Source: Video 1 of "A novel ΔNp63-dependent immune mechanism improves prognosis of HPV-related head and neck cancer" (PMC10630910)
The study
The authors ask whether the transcription factor ΔNp63 in HPV-positive oropharyngeal carcinoma cells affects tumour cell behaviour and their interaction with immune cells. They use patient samples, human carcinoma lines and macrophages derived from the human monocytic line THP-1 by PMA treatment.

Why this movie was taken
It is a live companion to a co-culture assay otherwise scored on fixed cells after 4 h. SCC90 carcinoma cells (HPV16-positive, base of tongue) carry a green cell tracker dye; THP-1 macrophages carry a deep red cell tracker dye. The dyes mark which population a cell came from. SCC90 cells were seeded onto the macrophages at a 1:1 ratio. The caption does not state any siRNA treatment for this movie. Single panel, colours over a transmitted-light image, IncuCyte S3, 20X objective, one image every 10 min for 22 h 20 min. Clock printed in the frames; scale bar 100 µm.

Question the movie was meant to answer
How do macrophages and carcinoma cells behave towards each other over time, and where does the green label go?

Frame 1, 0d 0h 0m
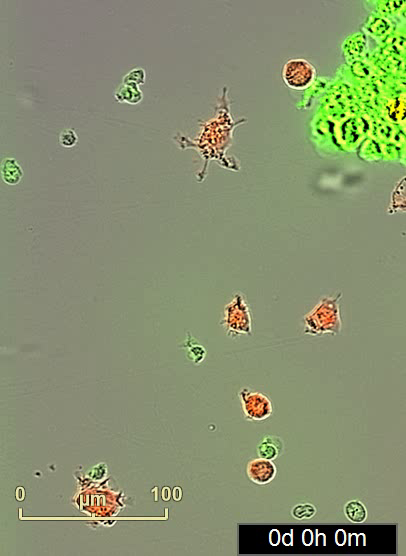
Two populations share this dish and are just beginning to meet. The THP-1 macrophages have been driven by PMA from suspended monocytes into adherent phagocytes, which probe with actin-rich protrusions and can engulf whole cells or debris or nibble pieces from living neighbours. SCC90 cells are epithelial carcinoma cells, and cell-cell adhesion tends to hold them in islands. Each tracker dye marks origin, not viability, so carcinoma tracker inside a macrophage would point to uptake of tumour material, although a cell lying above or below another could mimic it.

At the start, the macrophages differ in how far they have spread: one near the island extends several branched processes, others are compact with short spikes, and a few are round and probably weakly attached. Most carcinoma cells here sit in one dense, strongly labelled island. A round macrophage already touches its edge, and a spot where both trackers overlap suggests another macrophage on, under or within it. Scattered carcinoma-tracker bodies, roughly 10–15 µm across, are smaller than most macrophages and may be single cells, some of them damaged. Two of these bodies already touch macrophages, but each remains a distinct object outside the macrophage body, so contact is evident and engulfment is not.

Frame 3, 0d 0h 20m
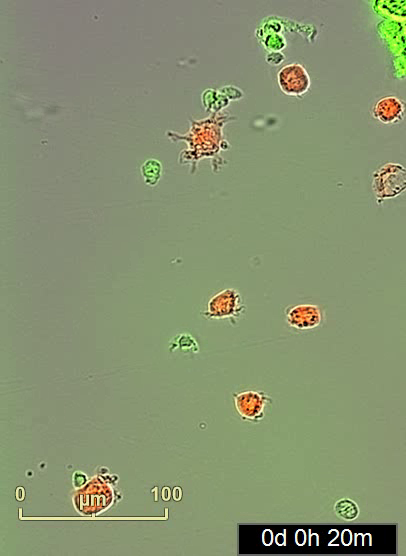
Attachment is sorting the cells more than attack is. The SCC90 island shifts slightly over the first 10 min, then most of it leaves the field in the next 10, too far and too uniformly for crawling; an unattached clump carried by medium flow fits better. Loose carcinoma bodies also shift by tens of micrometres, while the spread macrophages barely move.

The departing island uncovers a macrophage where both trackers had overlapped, now without obvious carcinoma tracker, so that overlap was probably stacking rather than uptake. The round macrophage at the edge likewise showed brief overlap at 10 min but looks clear now.

A round macrophage and its carcinoma partner travelled together before disappearing from view, suggesting adhesion, although shared flow could contribute. A drifting carcinoma cluster now touches the branched macrophage's processes, which have shortened. Another macrophage has rounded from a triangle to an oval, consistent with rapid actin remodelling. No engulfment is evident.

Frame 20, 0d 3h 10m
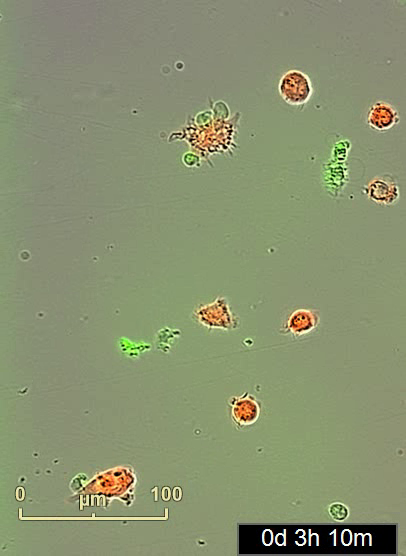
The branched macrophage is now holding on to tumour cells rather than just meeting them. The carcinoma bodies at its upper edge stay put, and a loose oval carcinoma body reaches its lower side by 1 h and is still there more than 2 h later. Drift, macrophage pulling or both could have delivered that body, but its retention points to adhesion. While held, it shrinks from about 17 µm long to a compact sphere about 11 µm across, which fits rounding or condensation of a dying cell, or nibbling. The lowest macrophage likewise keeps its carcinoma partner while rounding up and then elongating, so this bond survives cortical remodelling.

Contact does not guarantee capture: around 1 h 40 min, carcinoma bodies lie against two other macrophages and are gone by 2 h 10 min. A larger carcinoma clump travels roughly 100 µm per half hour past several macrophages, again more like flow than crawling. Two ragged, perhaps damaged, carcinoma bodies settle side by side.

The captured bodies remain distinct and peripheral, with no clear tracker inside macrophages, so the evidence supports tethering, not yet engulfment.

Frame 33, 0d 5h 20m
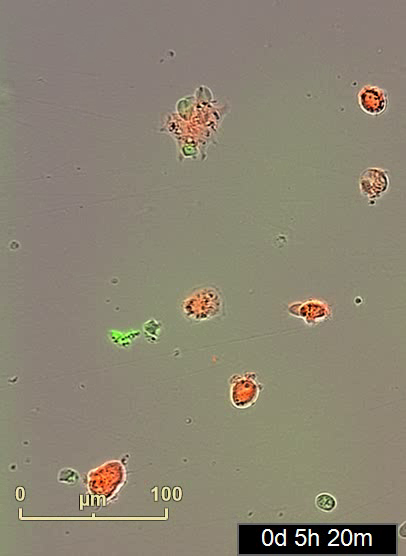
The branched macrophage is drawing its captured tumour cells closer. Its long processes shorten, and the lower carcinoma body, at its rim at 3 h 10 min, ends up among its processes against the cell body, while one of the upper pair now overlaps its margin. Actin-driven retraction with an early phagocytic cup could do this, but all three bodies keep distinct outlines, so full engulfment is not shown.

The lowest macrophage corrects my earlier reading of a durable bond: it repeatedly extends and contracts beside its carcinoma partner, sometimes with a gap between them, while the partner stays put relative to its surroundings. The dish may be holding that partner.

The larger carcinoma clump touches a round macrophage by 3 h 50 min but is gone by 4 h 20 min. Neither neighbouring macrophage gains obvious carcinoma tracker, so detachment is likelier than uptake. The two ragged carcinoma bodies meanwhile come into contact, with no macrophage touching them.

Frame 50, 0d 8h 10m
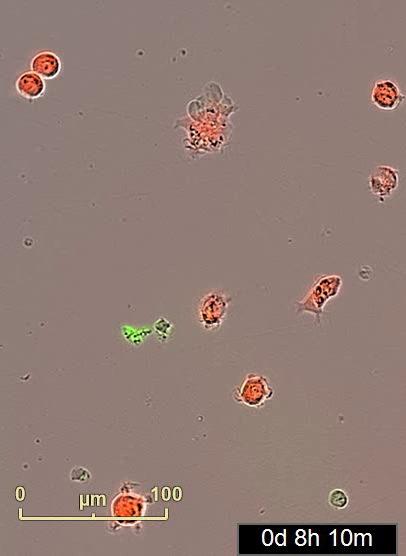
The branched macrophage is moving a captured carcinoma body round its rim while that body loses its tracker. The lower body passes to the right flank by 7 h, overlaps the macrophage there at 7 h 10 min and reaches the upper right margin by 7 h 20 min, where it stays outlined beside the older pale bodies until 8 h 10 min. It was therefore not engulfed from view; actin-driven reshaping of the macrophage surface could carry it.

Its tracker meanwhile falls by about half between 6 h 30 min and 6 h 50 min and is almost gone by 7 h 50 min. General dimming does not explain this, because the untouched ragged pair, one bright and one dim, both hold steady. Membrane failure in a dying tumour cell, damage by the macrophage, or acidification inside a bulging phagosome would fit.

The lowest macrophage crawls away from its former partner, supporting weak attachment. A bright carcinoma clump meets it at 6 h 20 min, lies beyond its opposite side by 6 h 40 min, and is gone by 7 h 10 min without obvious tracker transfer. Another macrophage repeatedly extends and contracts, ending polarised. Two round macrophages arrive together, probably loosely attached.

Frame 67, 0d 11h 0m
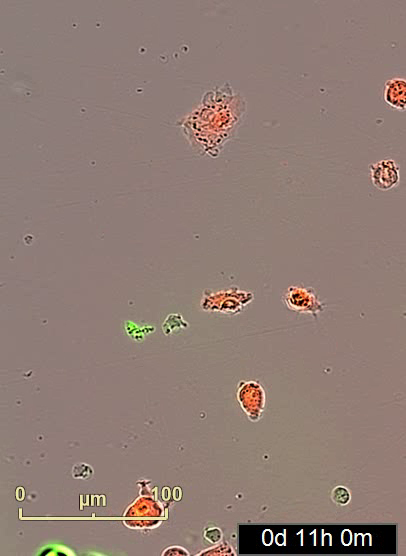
The branched macrophage keeps its captured carcinoma bodies at its surface and rearranges them. The pale bodies stay outlined through the interval: two remain on the upper margin at 11 h, while a third shifts from the upper left to the left flank by about 10 h 30 min, keeping a little tracker, and looks folded against the edge by 11 h. Continuing adhesion with slow surface movement fits, and no carcinoma tracker is evident deeper in the macrophage, so engulfment is still not shown.

Tracker can be low without uptake: the dim member of the ragged pair, like the pale isolated bodies, has no macrophage touching it. Leakage or uneven loading could explain this. The pair separates slightly, and the dim body changes shape without macrophage contact.

The polarised macrophage extends a long process, retracts, re-extends and contracts again, consistent with actin-myosin-driven probing. The two round macrophages are gone by 8 h 40 min, supporting weak attachment. By 11 h, brightly labelled carcinoma cells and more macrophages enter at the lower edge, where one pale carcinoma body meets a macrophage, creating new opportunities for contact.

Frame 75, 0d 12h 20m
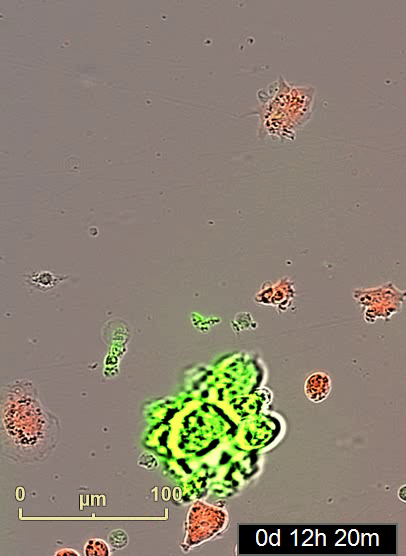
The branched macrophage gives its best sign of taking tumour material inside its outline. The pale carcinoma body on its left flank slides to the lower left by 11 h 10 min and is still outlined at 11 h 20 min. From 11 h 30 min a patch of mixed signal takes its place and by 12 h 20 min lies within the macrophage's outline. Partial engulfment fits, but the macrophage could be spreading over or under the body. The other pale bodies stay outlined on its upper margin.

The isolated macrophage below the central one blebs over its whole surface at 11 h 50 min, then contracts to a small sphere with about a fifth less area and does not respread. This fits the start of apoptosis, with no tumour contact to trigger it.

The large SCC90 island stays cohesive but poorly anchored. It is fully in view by 11 h 30 min, shifts and rotates as a unit, almost leaves by 12 h 10 min, then moves more than 60 µm back within 10 min, fitting flow rather than crawling. It repeatedly meets the same lower macrophage, which shows no obvious carcinoma tracker when exposed. A pale carcinoma body stays put as the island passes over it, so it is probably stuck to the dish. An elongated carcinoma body with a pale, bleb-like end has probably drifted in.

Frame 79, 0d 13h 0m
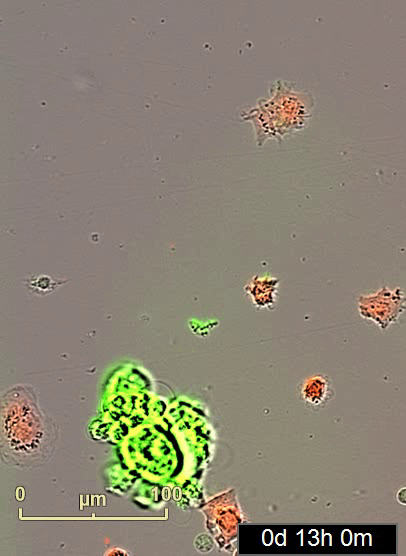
The central macrophage captures tumour material. By 12h 30m it has reached the dim member of the ragged carcinoma pair. It then elongates with that body at its end and contracts by 12h 50m, when the body is no longer distinct and carcinoma tracker overlaps the macrophage. A small spot of tracker remains at its upper margin at 13h. Actin-driven grasping and engulfment would fit this sequence, but the elongated, bleb-bearing carcinoma body swept closely past at 12h 40m and could have left the tracker, and folding over the captured body is also possible. The bright partner, untouched, stays put.

The island rotates as a unit. One of its large rounded cells gives way to smaller lobes beside a thin, clear bubble by 12h 50m, suggesting blebbing and probably death, with no macrophage touching it. The lower macrophage keeps contacting the island without obvious tracker gain. The small round macrophage that blebbed at 11h 50m now sprouts a ring of clear blebs and does not spread again, which fits continuing apoptosis rather than probing.

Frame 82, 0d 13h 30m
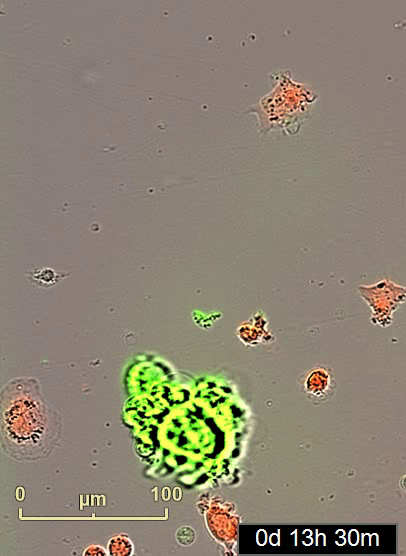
The central macrophage crawls while carrying its captured tumour material. Measured against the bright ragged carcinoma body, it moves about 30 µm in 30 min, passing through elongated and knobbed shapes that fit actin-driven extension and myosin-driven rear retraction. A pale, weakly tracker-positive body reappears on its upper margin at 13h 10m and a remnant stays there at 13h 30m, so the dim carcinoma body was probably folded against the macrophage rather than fully engulfed, and my earlier reading of engulfment weakens. Travelling together favours firm attachment or a partial phagocytic cup. The macrophage ends closer to the bright body without touching it; chemotaxis is possible, but one approach cannot show it.

The SCC90 island shifts and its lower lobes tuck in, through turning or compaction. The lower macrophage stretches toward it at 13h 10m, then retracts, leaving a gap by 13h 30m without obvious tracker gain: contact remains reversible.

The branched macrophage's patch of mixed signal lies at its lower margin, and by 13h 30m a clear, weakly tracker-positive body bulges out there. This is probably the captured carcinoma body re-emerging, so it may never have been fully enclosed.

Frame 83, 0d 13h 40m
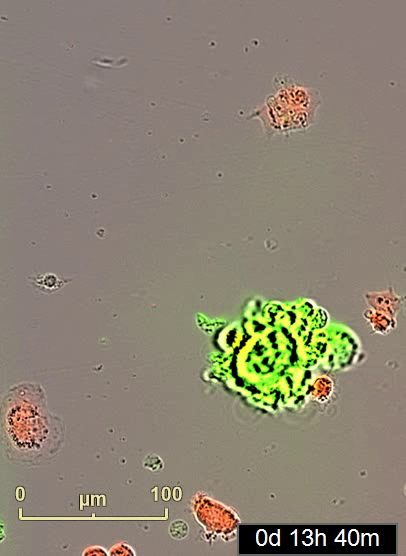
The SCC90 island is still being carried as a cohesive but unanchored body. It travels about 75 µm in 10 min and turns, swinging its large rounded lobe to the opposite side, while the macrophages and the bright ragged carcinoma body stay nearly in place; flow fits better than crawling. Its departure from the lower macrophage, which pulls in its spiky processes, argues against a tether there.

This ride creates new contacts without pursuit: the island now abuts the small round, blebbing macrophage and covers the central macrophage's position. A patch of mixed signal at the island's edge may be that macrophage underneath, but overlap here cannot show uptake. A pale carcinoma body is exposed behind the island, probably left stuck to the dish.

The branched macrophage's clear, tracker-positive body is no longer outlined outside it, but tracker remains just within its lower margin, so the body has probably been drawn back in or folded under; handling looks reversible. Rounded structures elsewhere in the macrophage could be vacuoles or phagosomes, but lack obvious carcinoma tracker. The macrophage to the right contracts into two lobes without tumour contact.

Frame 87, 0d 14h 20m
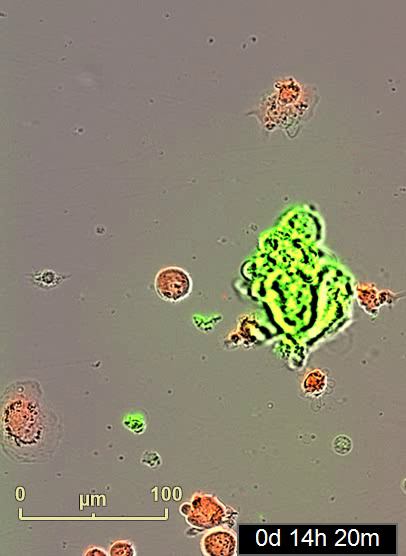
The central macrophage makes the clearest crawling approach to the SCC90 island so far. As the island turns and moves off it by 13h 50m, the macrophage shows no obvious carcinoma tracker over its body, so the mixed signal there was probably stacking. It brushes the bright ragged body at 14h, moves on, reaches the nearly stationary island's edge by 14h 10m and overlaps it by 14h 20m. Leaving the ragged body weakens the idea that it was seeking that target. A pale, outlined body trails from its rear at 14h 10m, probably the remnant it has been carrying. Actin-driven extension fits the approach, but it is still contact rather than uptake, and chemotaxis is unproven.

The macrophage on the island's other side stretches to it by 13h 50m, contracts away by 14h 10m, then nears it again, so probing remains reversible. A large round macrophage travels toward the island, the last 10 min covering over 50 µm; a bright carcinoma clump and a pale body move broadly the same way, favouring flow over recruitment.

The branched macrophage's clear body bulges from its lower margin again by 14h, weakly tracker-positive, while the dense cell body gathers opposite. Repeated emergence argues against completed engulfment.

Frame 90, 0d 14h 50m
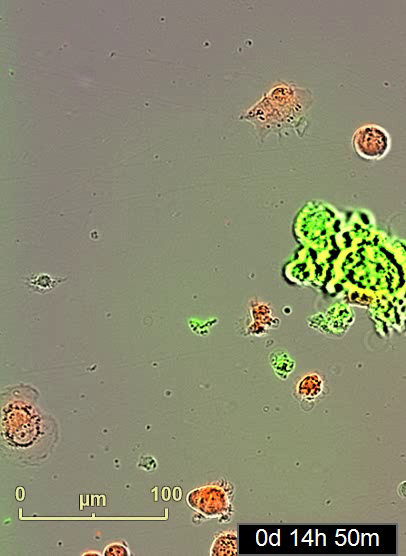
The central macrophage's crawl to the SCC90 island ends in contact without detectable uptake. It pushes further over or under the edge, giving strong mixed signal by 14h 40m. When the island then turns and moves off within 10 min, the exposed macrophage is compact, with no obvious carcinoma tracker, so this overlap was again probably stacking. The opposite macrophage also stays in contact, extending and shortening processes; the new mixed patch lies close to its last position, so the island has probably swung over it. A ragged, dimmer carcinoma cluster appears behind the island, either shed or previously hidden beneath it.

The large round macrophage stays spherical and skirts the island, covering roughly 50–65 µm every 10 min without clear contact, strengthening flow over recruitment. A bright carcinoma clump also drifts to within a small gap of the small round macrophage. The branched macrophage spreads its gathered body flatter, while the lower macrophage extends a broad process and retracts it, without tumour contact.

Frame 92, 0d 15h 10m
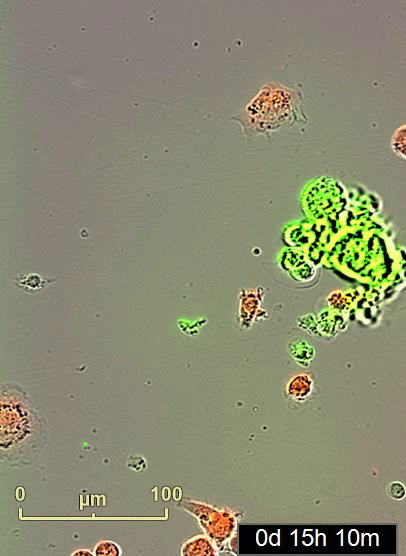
The SCC90 island uncovers the macrophage at its lower edge, and again contact has left no clear uptake. By 15h 0m that cell appears compact, with little obvious carcinoma tracker, touching both the island and the ragged carcinoma cluster; by 15h 10m mixed signal remains only on the side where island material overlaps it. This supports stacking over transfer, though small nibbled fragments could be missed. The ragged cluster stays nearly fixed as the island turns and shifts, so it is probably anchored independently.

The island also loosens at one margin: smaller rounded lobes separate beside a thin, clear bubble, suggesting blebbing, perhaps from dying cells, or unfolding during rotation. No macrophage touches them; the central one changes shape but barely advances. The drifting carcinoma clump passes close to the small round macrophage without evident capture.

Away from tumour cells, the lower macrophage shifts about 25 µm, extends a long tapered process and meets a neighbouring macrophage, consistent with actin-driven probing. The branched macrophage gathers its body again.

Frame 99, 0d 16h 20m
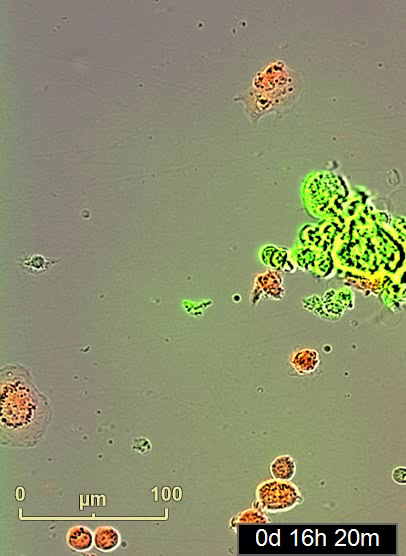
The SCC90 island is loosening where its smaller lobes have begun to peel away, bringing tumour material to the central macrophage. A gap opens beside the lobes by 15h 40m, before clear macrophage contact, so weakened adhesion or rotation of the island, rather than macrophage pulling, probably started it. The macrophage stretches toward the lobes by 16h 0m and touches them at 16h 10m. By 16h 20m the lobes have swung outward, apparently still linked to the island, with the macrophage compact beneath them and without obvious carcinoma tracker: contact, not uptake.

The opposite macrophage lies flattened under or along the island's edge, its mixed signal again consistent with overlap. The ragged cluster stays anchored as a gap opens between it and the island.

The carcinoma clump lingers beside the small round macrophage for an hour, then disappears within 10 min without obvious tracker gain there, favouring detachment. Below, the lower macrophage retracts its long process, and a chain of touching macrophages shifts and turns together within 10 min, suggesting weak attachment to the dish.

The branched macrophage still carries two clear, pale carcinoma-like bodies at its rim at 15h 50m and one at 16h 10m; none is distinct at 16h 20m. Folding, detachment or engulfment could explain this, and a brighter background in that frame prevents a judgement from tracker.

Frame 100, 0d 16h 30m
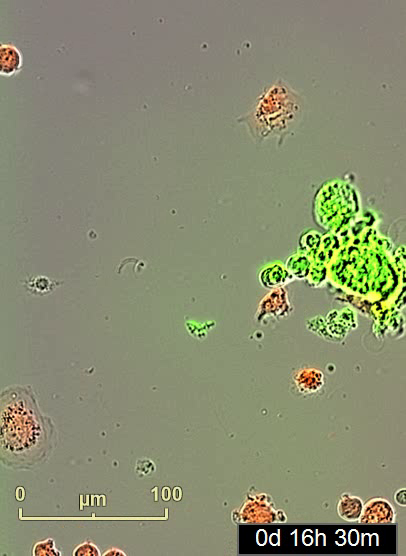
The SCC90 island is turning against partly fixed contacts, and its peeling lobes are opening out. Allowing for a shift of about 14 µm in the whole view, the large rounded lobe and the inner small lobes swing round together, while the outermost lobe barely moves. The lobes are now more distinct and strung out, with a thin, bright link to the outermost one. The central macrophage also holds its place and tapers to a point against that lobe. It could be acting as an anchor, but adhesion of the lobe to the dish would do the same. No carcinoma tracker is evident in the macrophage, so this is still contact without visible uptake. The ragged cluster stays anchored.

The opposite macrophage remains a thin wedge along the island's edge. Two members of the lower macrophage chain have probably separated from their spiky neighbour, travelling roughly 45–65 µm together, which supports weak attachment and flow. The branched macrophage spreads its dense body flatter, with fine processes.

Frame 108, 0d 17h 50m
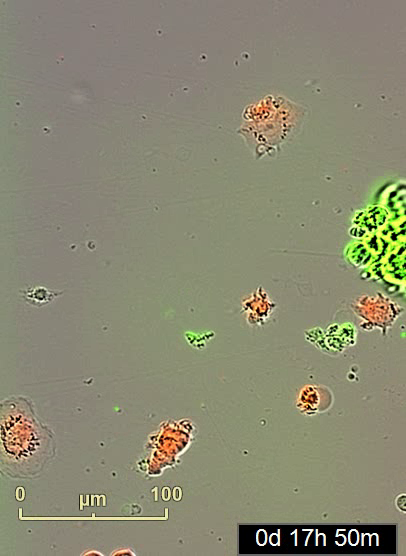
The lower macrophage now makes the new tumour contact. It crawls or partly drifts while extending and rounding up, draws alongside a pale, stationary carcinoma body by 17h 10m and covers its position by 17h 20m. At 17h 50m only a small, weakly tracker-positive piece is distinct at its trailing edge. Partial capture would fit, but folding or displacement of the body would too, as no carcinoma tracker shows clearly inside.

The SCC90 lobes leave the central macrophage by 16h 40m and gather back against the island as it turns, which weakens my suggestion of an anchor. The macrophage does not follow. The opposite macrophage, uncovered by 17h, again lacks obvious carcinoma tracker and probes the island repeatedly. Small tracker-positive specks appear, possibly shed carcinoma fragments.

The small round macrophage, rounded and blebbing since about 12h, begins to lose its membrane integrity: a small blister at 17h 30m becomes a large clear balloon by 17h 50m, without tumour contact. This fits secondary necrosis, the lytic swelling that can follow apoptotic blebbing in macrophages [PMC5216131], although no death marker is present here. A round macrophage passes close to the branched one at 17h 10m and is gone by 17h 40m.

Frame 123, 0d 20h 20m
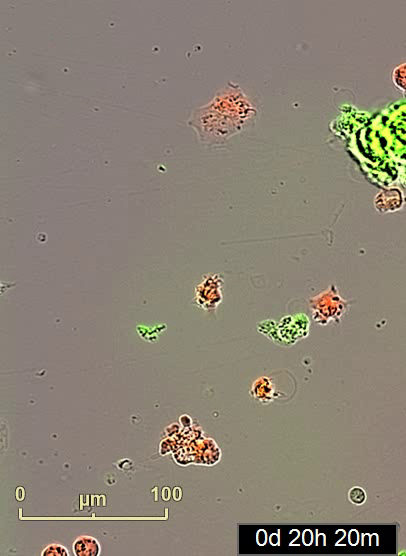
The lower macrophage goes from vigorous movement to disintegration within about an hour. It stretches, rounds and re-spreads until 19h 40m while a pale carcinoma fragment travels around its edge. At 19h 50m it is covered in blebs beside a smooth sphere; by 20h it is one large smooth body with a small dense knob, and at 20h 20m it breaks into rounded lobes. Blebbing before break-up fits apoptosis. The fragment hangs outside the cell at 20h to 20h 10m, and a similar body lies free by 20h 20m, perhaps linked by a fine strand, favouring adhesion and release over engulfment.

The small round macrophage is now probably lysed: its balloon is large and thin-walled by 18h 20m and persists two hours later, while the cell body condenses and no tumour cell touches it. Its mixed signal rises during this condensation, so autofluorescence or concentrated dye is likelier than fresh uptake.

The macrophage beside the ragged cluster touches it by 18h 20m, then retracts without obvious tracker gain. The SCC90 island turns and, by 20h 20m, has shifted upward beyond the roughly 34 µm sideways shift of the whole view. A clear bubble persists at its margin, suggesting local cell damage, and a rounded macrophage now abuts its lower edge without clear uptake.

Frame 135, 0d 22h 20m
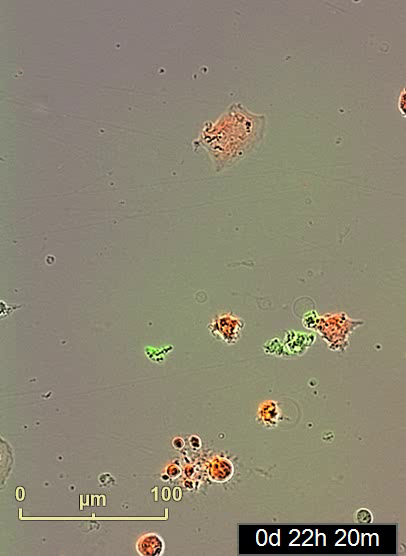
The macrophage beside the ragged carcinoma cluster makes the clearest candidate for tearing off tumour material. It elongates against the cluster by 21h 20m. By 21h 40m, tracker-positive material stretches up to its edge, and by 22h a small piece is separate from the cluster, held there to the end beside a clear bubble. Macrophage adhesion and contraction could have pulled it free, but the bubble preceded contact, so a damaged cell may have been detaching anyway. The piece stays outside: tethering, with no uptake shown.

The lower macrophage's lobes separate into rounded bodies among scattered debris by 20h 40m and never reunite, which favours apoptotic fragmentation over reversible blebbing. A pale, weakly tracker-positive scrap lies beside the debris, perhaps released from the dying macrophage or simply stuck nearby. The small round macrophage keeps its balloon and condensed body with mixed signal, while the broad spread macrophage still remodels.

The island sheds its lower macrophage contact by 20h 40m, turns, then leaves view in the last 20 min, again fitting flow. Carcinoma tracker therefore ends mainly in tumour bodies, without clear transfer into macrophages here.

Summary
THP-1 macrophages remodel actin to spread, probe and grip, while SCC90 adhesion keeps carcinoma cells in islands that hold together but anchor poorly. From 0h to 20 min, most of the island left the field as if carried by flow. From 30 min to 1h the branched macrophage caught several carcinoma bodies and then held them for hours. One shrank while held, lost most of its tracker between 6h 30m and 7h 50m, and was moved round the rim still outlined. From 11h 30m a patch of mixed signal lay within this macrophage, but a clear, weakly tracker-positive body bulged out again by 13h 30m. From 12h 30m the central macrophage carried a dim carcinoma body at its surface. The island was back from 11h 10m, and several macrophages touched or overlapped it, but those later uncovered showed no obvious carcinoma tracker. Island lobes loosened from about 15h. One macrophage blebbed and shrank at 11h 50m and ballooned from 17h 30m; another blebbed at 19h 50m and broke up by 20h 40m. A third held a detached carcinoma piece (22h–22h 20m). The island left in the last 20 min.

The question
The movie answers partly. Macrophages probe, grip and release carcinoma cells, and sometimes crawl to them (14h–14h 20m), but flow brings many encounters and directed attraction is unproven. Carcinoma tracker stays mainly in tumour bodies, which drift away, remain stuck or become pale. Mixed signal at the island usually resolves into stacking (13h 40m–13h 50m, 14h 40m–14h 50m, 15h–15h 10m). The best uptake candidate is the branched macrophage (11h 30m–13h 40m), where engulfment looks partial or reversible. At about 4 h, the time of the fixed assay, its carcinoma bodies were held at the rim, so overlap scored then could include attached cells. Small fragments could be missed in this flat view, and with no comparison condition the movie cannot test ΔNp63.

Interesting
1. A captured carcinoma body loses tracker fast while still outlined (6h 30m–7h 50m), although the untouched ragged pair, bright and dim, holds steady. I am confident of the loss, not its cause: spontaneous membrane failure, damage by the macrophage or phagosome acidification. A pH-sensitive tumour label, a stable genetic reporter, propidium iodide and confocal imaging would separate these.

2. Two macrophages probably die by apoptosis with different endings. Both bleb over their whole surface (11h 50m, 19h 50m); one balloons almost 6 h later, fitting secondary necrosis, and the other fragments within an hour. The first had no visible tumour contact before blebbing; the second carried a carcinoma fragment. Macrophages elsewhere show blebbing followed by ballooning [PMC5216131], but the gasdermin E mechanism proposed there was not supported in THP-1 monocytes [PMC6288192]. The ballooned cell's late mixed signal rose after lysis began, so it is weak evidence of uptake. Macrophage-only and unlabelled controls, caspase-3/7 and propidium iodide would help.

3. A carcinoma piece separates beside a macrophage (21h 40m–22h), suggesting mechanical tearing or capture of a dying cell's fragment. Separation is clear; causation is uncertain, because a bubble preceded contact. Actin or myosin inhibition and annexin V could distinguish these.

